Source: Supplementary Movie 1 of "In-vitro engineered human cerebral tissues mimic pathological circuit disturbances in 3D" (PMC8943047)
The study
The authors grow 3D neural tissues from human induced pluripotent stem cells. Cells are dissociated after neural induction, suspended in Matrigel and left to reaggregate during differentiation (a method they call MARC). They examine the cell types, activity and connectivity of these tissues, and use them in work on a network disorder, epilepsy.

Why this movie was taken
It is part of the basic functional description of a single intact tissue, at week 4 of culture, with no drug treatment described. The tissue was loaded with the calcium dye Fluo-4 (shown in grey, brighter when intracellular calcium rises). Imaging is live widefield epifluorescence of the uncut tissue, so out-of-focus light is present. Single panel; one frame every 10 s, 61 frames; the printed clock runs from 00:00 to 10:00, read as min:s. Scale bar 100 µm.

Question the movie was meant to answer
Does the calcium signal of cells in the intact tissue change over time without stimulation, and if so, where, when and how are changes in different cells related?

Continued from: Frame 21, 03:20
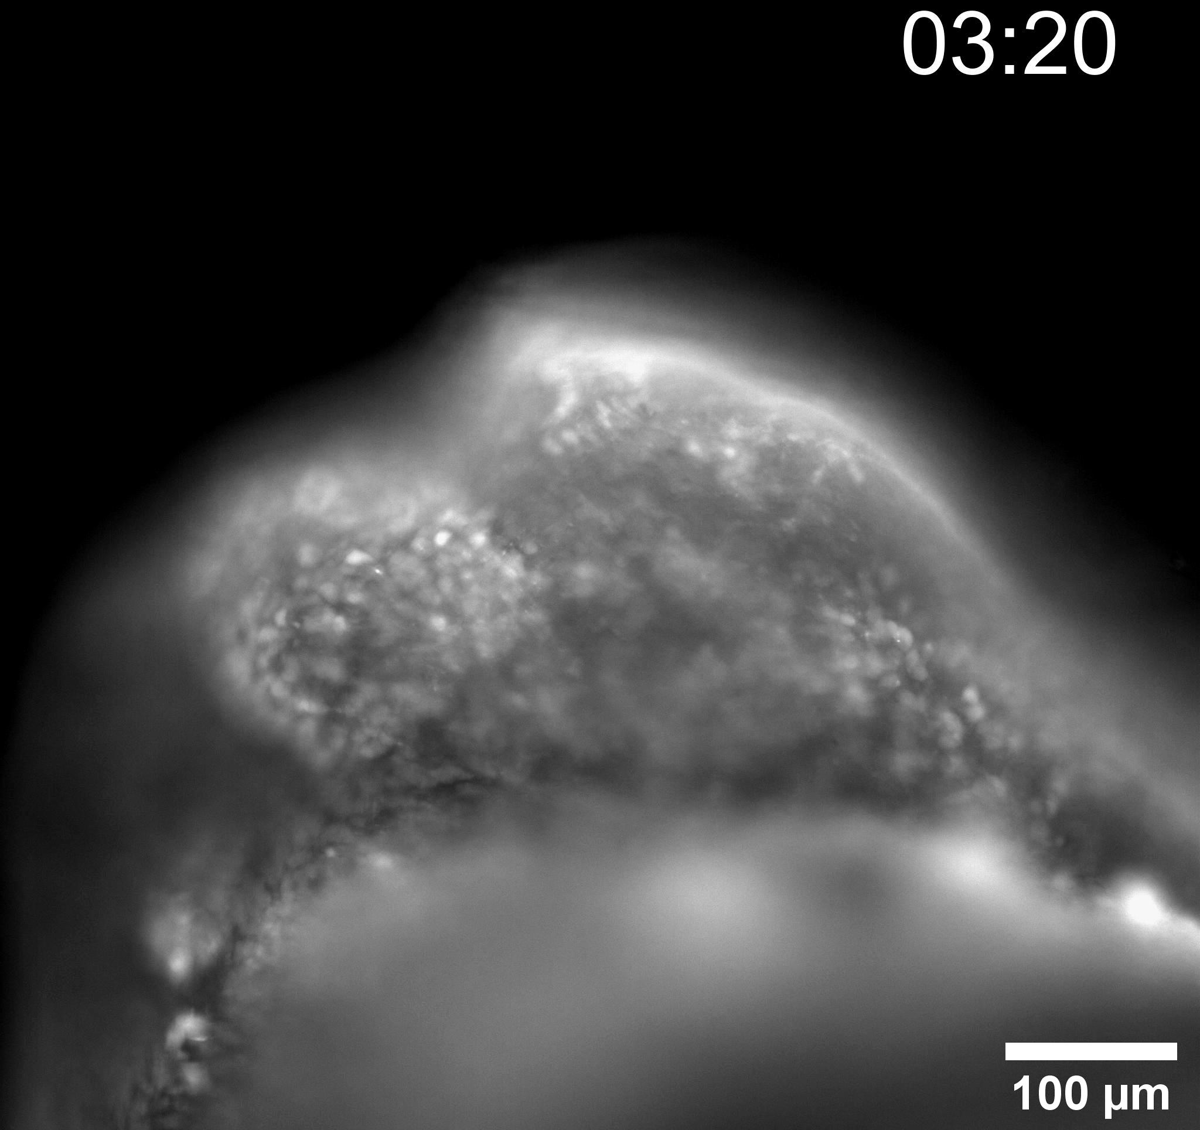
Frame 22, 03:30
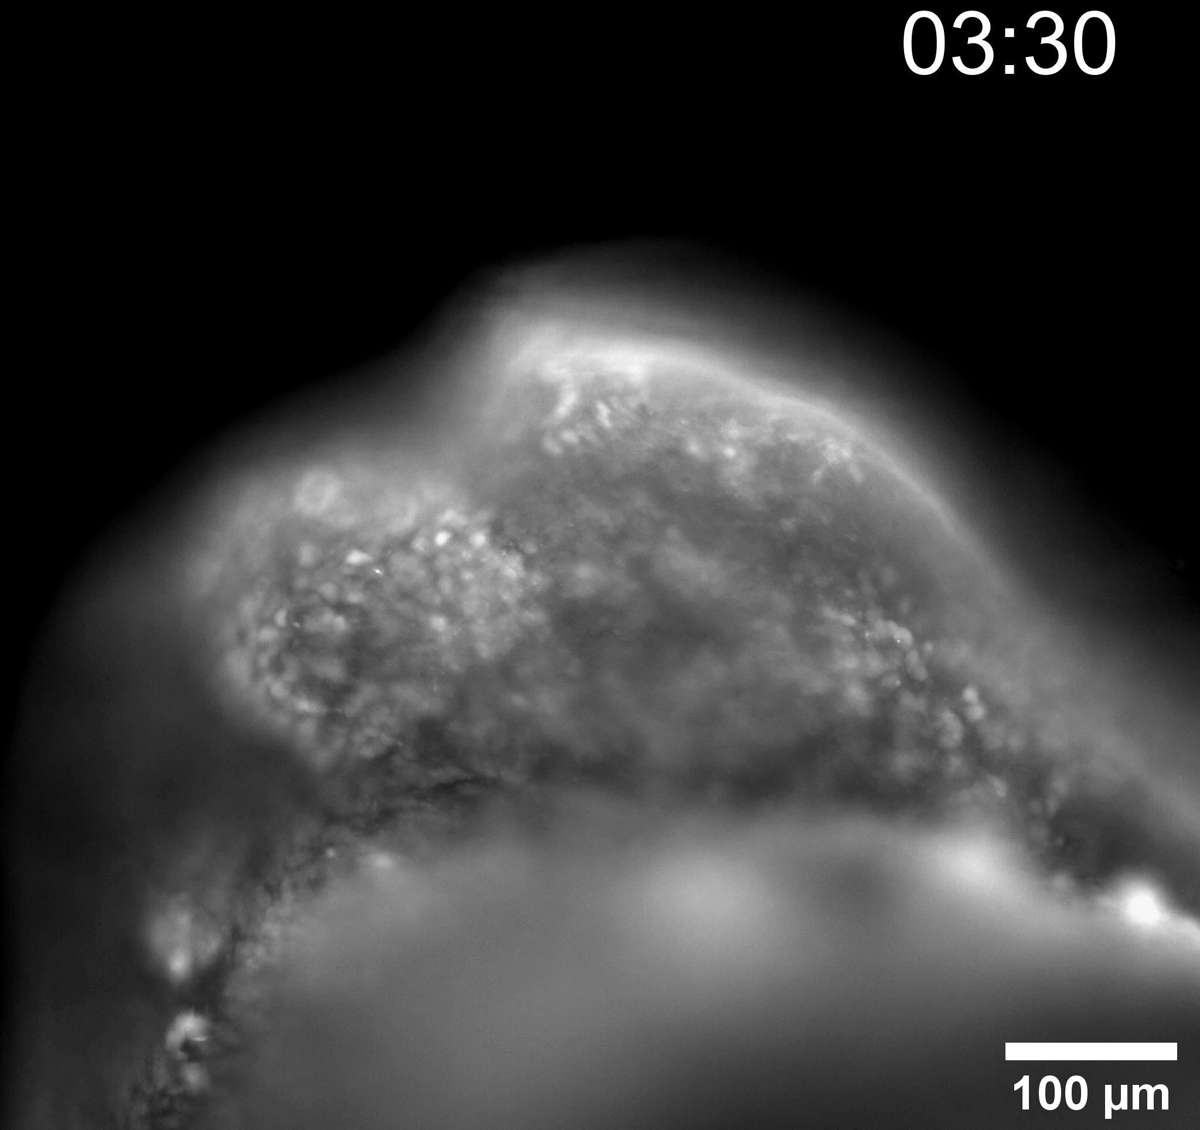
Calcium is probably rising again in the rounded profile atop the side lobe, while the tissue around it stays nearly quiet. Its rim becomes brighter and sharper over the last two samples, although the tissue as a whole looks dimmer in this step, so a general lamp change would act in the opposite direction. The focused somata just beneath it, including the lobe's brightest cell, change much less, which argues against a general focus shift, though a small local movement toward focus could add to the sharper outline. Together with its gain at 01:10, this supports a source that repeatedly admits or releases calcium and then clears it. Store release with refilling, or recurrent firing, would both fit, and two events do not establish a rhythm.

The profile looks ring-like with internal structure. It could be several cells, but defocus of a single bright cell can also produce a ring. No neighbour clearly follows it. The linked marginal pair is still settling from 03:00, so the event looks local, with no sign of spread at this sampling.

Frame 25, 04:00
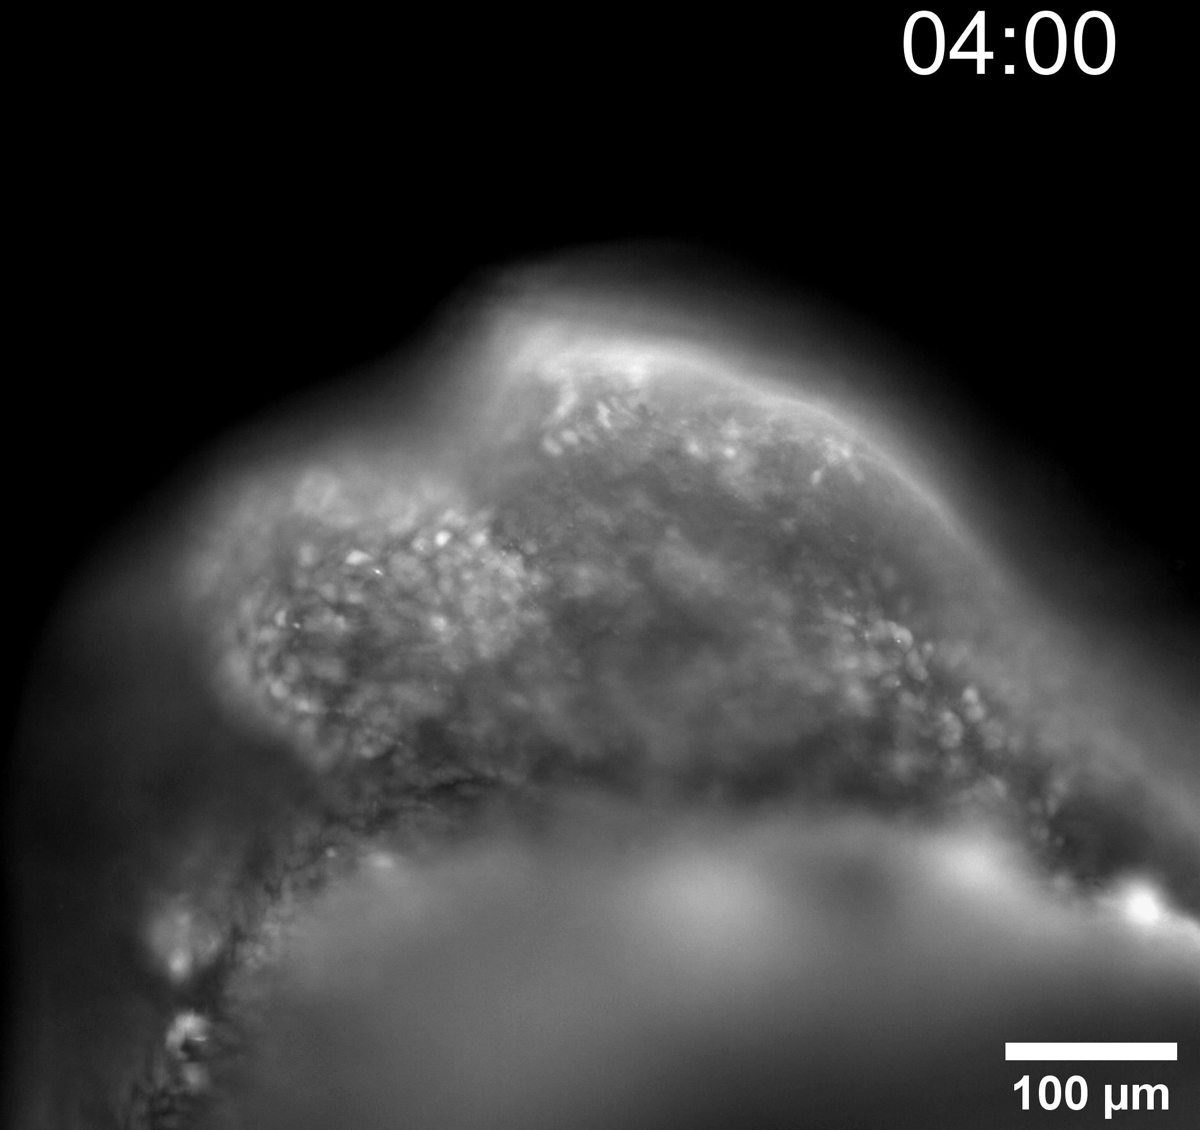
The rounded profile atop the side lobe is losing calcium again, while a marginal soma begins a new event. The profile's rim is still distinct at 03:40, then weakens and merges into the surrounding glow by 04:00. A decline over roughly 20–30 s is slow for a single brief neuronal transient and fits gradual pumping and ER uptake, or firing that tapers off. The focused somata just beneath it keep their sharpness, so general defocus is unlikely, though the source itself could have shifted slightly.

At 04:00 the soma lying between and below the linked marginal pair brightens again, its fourth rise after 00:10, 01:50 and 02:50. The pair itself does not follow and stays near baseline, so this soma has its own schedule even though it sits less than 30 µm from each of them. On the bulge's far lower flank another soma starts to brighten at 04:00. Somata beneath the apex stand out a little better only because the overlying glow has dimmed with the rest of the tissue; none of them clearly gains calcium. These sites lie well apart, and no intervening cells light up in sequence.

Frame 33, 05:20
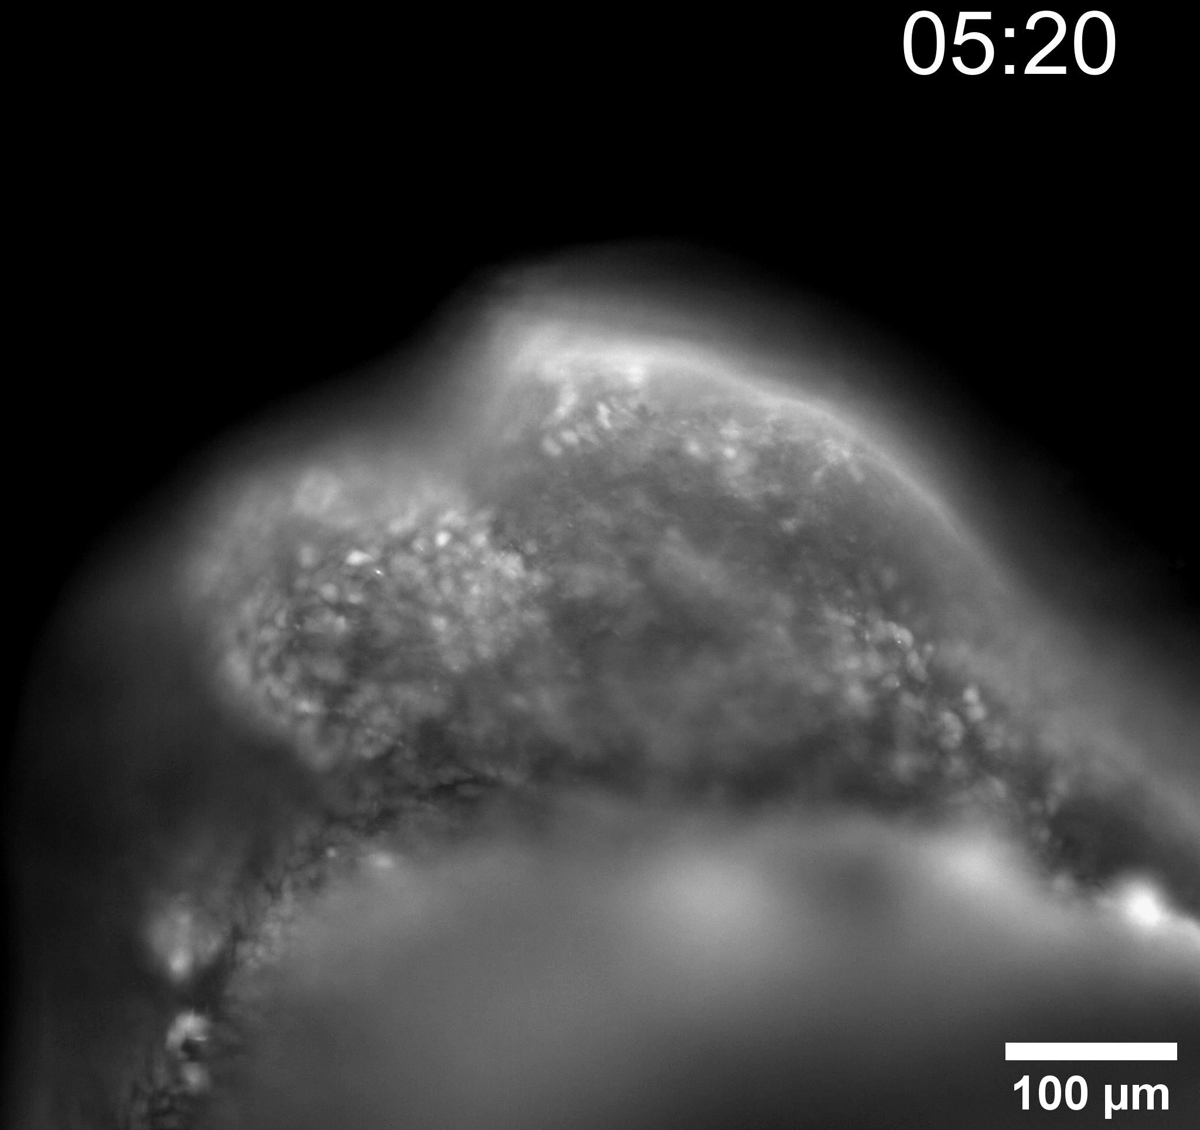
The marginal soma that rose at 04:00 has cleared within one 10 s step, so its events are shorter than those of the linked pair beside it, which last some tens of seconds. A brief burst of firing or a small store release would fit. The pair itself stays silent after 03:00: neither the elongated cell nor its partner rises between 04:00 and 05:20. That they are quiet together is as consistent with their being linked as their joint rises at 01:20 and 03:00.

A soma on the bulge's far lower flank behaves differently, rising over 04:00–04:10, staying raised to about 04:30 and settling by 05:00. Sustained entry, repeated firing or slow store release could hold its calcium up for that long.

The rounded profile atop the side lobe brightens slightly at 04:10 and again at 05:00, then begins to decline by 05:20. Renewed calcium entry or store release would fit its earlier recoveries, though slight movement toward focus could sharpen it too. The far-edge cell shows at most a small rise at 05:10. The bulge's diffuse interior changes only subtly and nothing spreads across it, so activity remains sparse and local.

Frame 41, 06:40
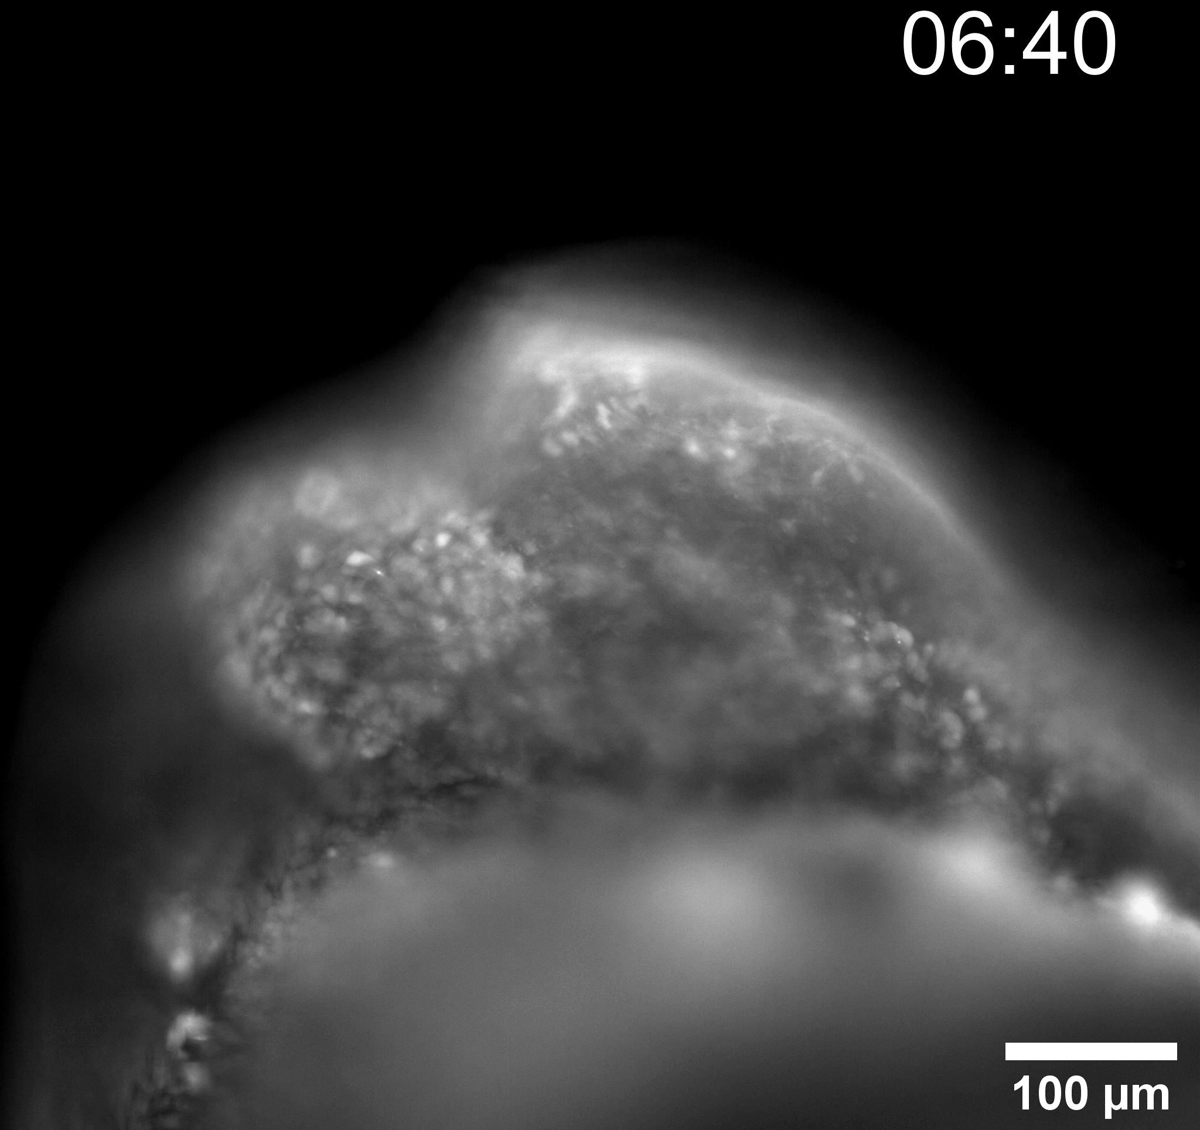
The far-edge cell of the underlying mass surges again, so the tissue is not quiet. It brightens by about half at 05:40, within one 10 s step, and is near its earlier level by 06:10, while the cluster just below it does not change. This is its third such surge, after 00:30 and 02:20, and the intervals of 110 and 200 s are unequal. Store release that needs time to refill would fit, as would bursts of firing set off irregularly.

The brief-firing marginal soma rises at 05:30 and more strongly at 06:20, clearing within one or two samples each time. The linked pair beside it remains silent, so the two kinds of marginal activity are separate. In the side lobe, a packed soma steps up by about 9% at 05:40 and sinks back over the next minute; that coincides with the far-edge surge, but the sites are well over 200 µm apart and one match may be chance. Another packed soma near the lobe's top swells slowly to a peak near 06:00 and fades by 06:40, which could be slow calcium or slight movement.

The rounded profile stays distinct, with no clear new fade. No travelling front appears.

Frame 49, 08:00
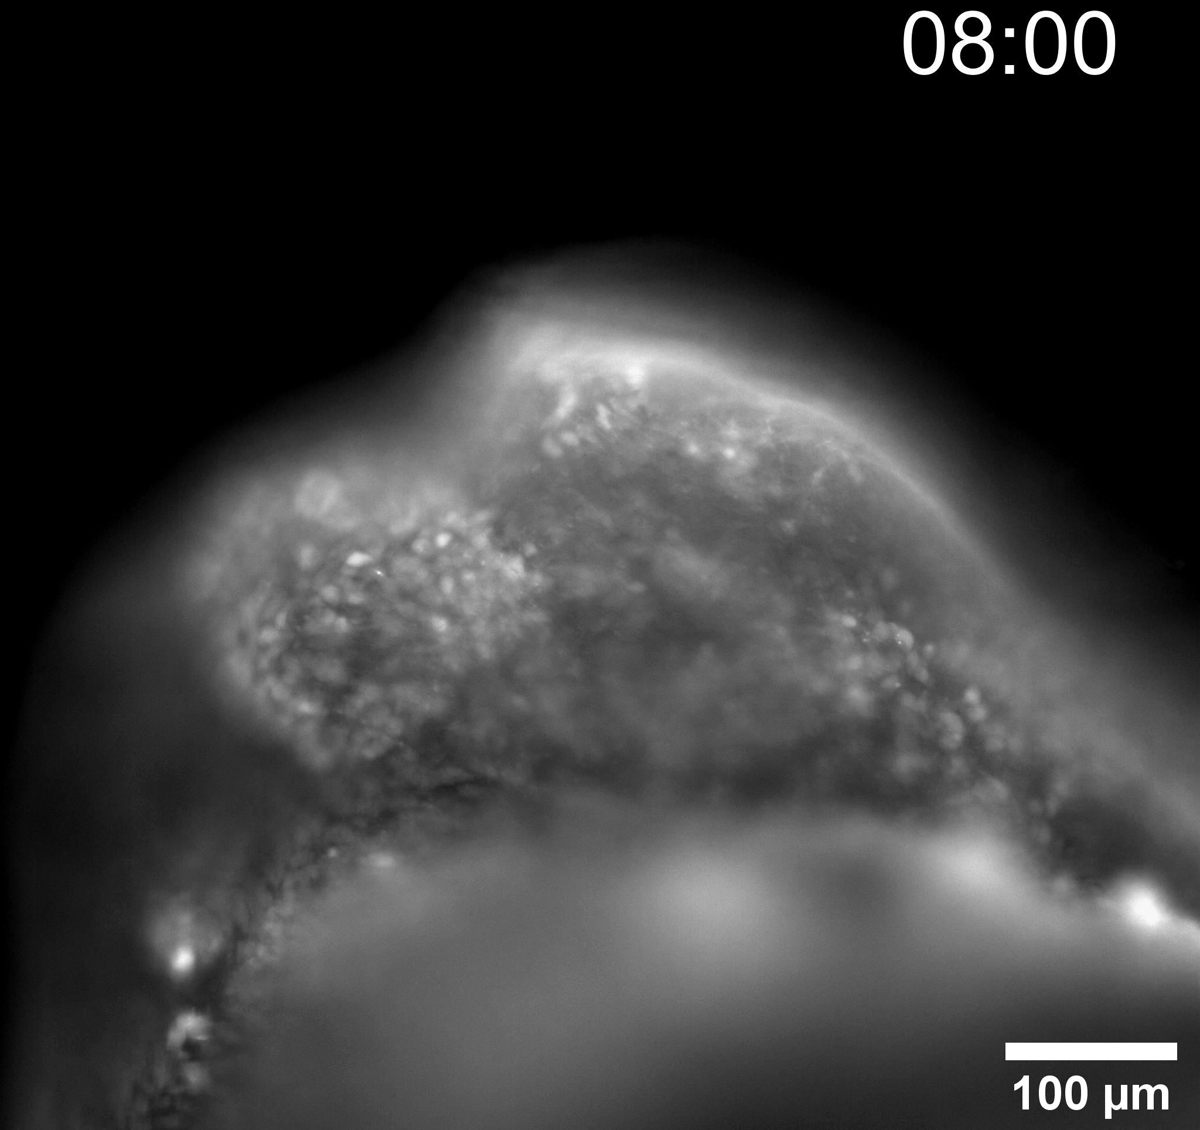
The far-edge cell of the underlying mass has just raised its calcium sharply, its strongest surge so far at about 60% above baseline. It stays near its earlier level through 07:50 and is bright at 08:00, while the cluster just below it hardly changes, so a lamp or focus shift is unlikely. A rise completed within one 10 s step fits channel opening or rapid store release, and its decay is still to be seen. By position it is the cell that surged at 00:30, 02:20 and 05:40; intervals of 110, 200 and 140 s argue against a strict pacemaker, although 10 s sampling could miss brief events.

The marginal soma continues its shorter events, at 06:50 and 07:20, only 30 s apart, so it recovers faster than the far-edge cell. The linked marginal pair stays silent. In the side lobe, the packed soma that stepped up at 05:40 does so again at 06:50 and 07:40, each time by roughly 9% with a slow decline. Repeated small calcium release would fit, since its neighbours do not follow and the tissue drifts only smoothly. No neighbouring region follows the far-edge cell, so its activity again appears to be its own.

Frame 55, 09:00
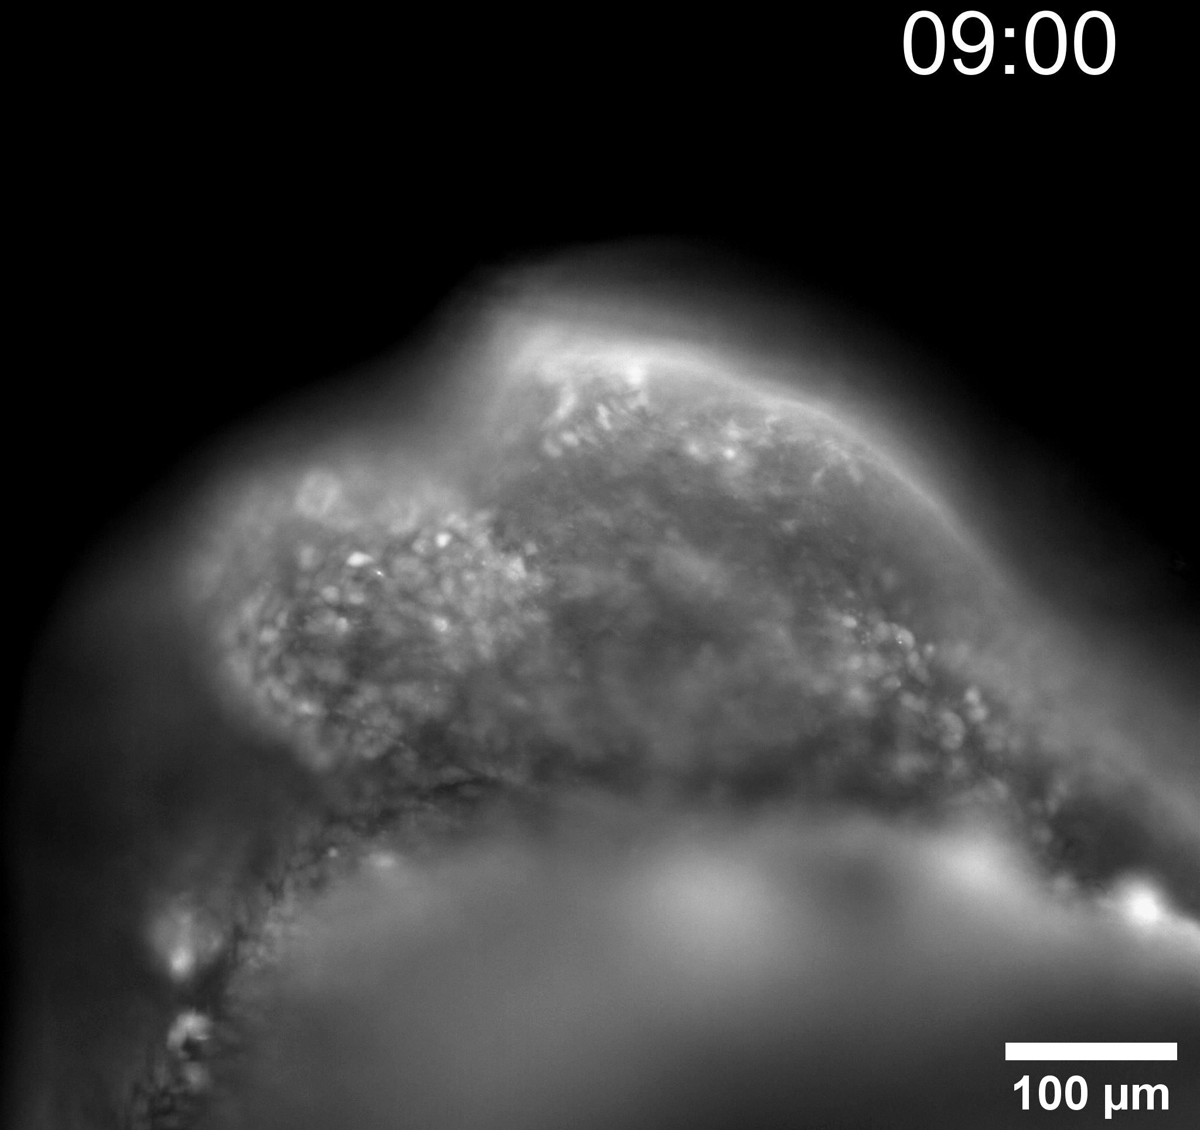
The soma beneath the bulge's apex fires again, eight minutes after its first event, and repeats it closely. At 08:40 it jumps by nearly a quarter in one step and is well on its way down by 08:50, and the spot and thin line beside it light up with it as at 00:40. The repeat supports a soma and its own process rising together, and shows that a cell can stay silent for most of the recording and still be excitable.

The far-edge cell clears its surge meanwhile: still bright at 08:10, weaker at 08:20 and close to its earlier level by 08:30–08:40. Pumping and ER uptake after store release would fit, as would a burst of firing that tapers off; a smaller rise follows there at 09:00, in the same cell or one beside it. At 08:20 a previously inconspicuous cell in the dark gap at the opposite end of the mass brightens by about three quarters and fades by 08:40, its only event so far. It lies more than 500 µm from the far-edge cell, with no active cells between, so no spread is implied.

The packed side-lobe soma steps up once more at 08:50. The linked marginal pair stays silent, and no front links these sites.

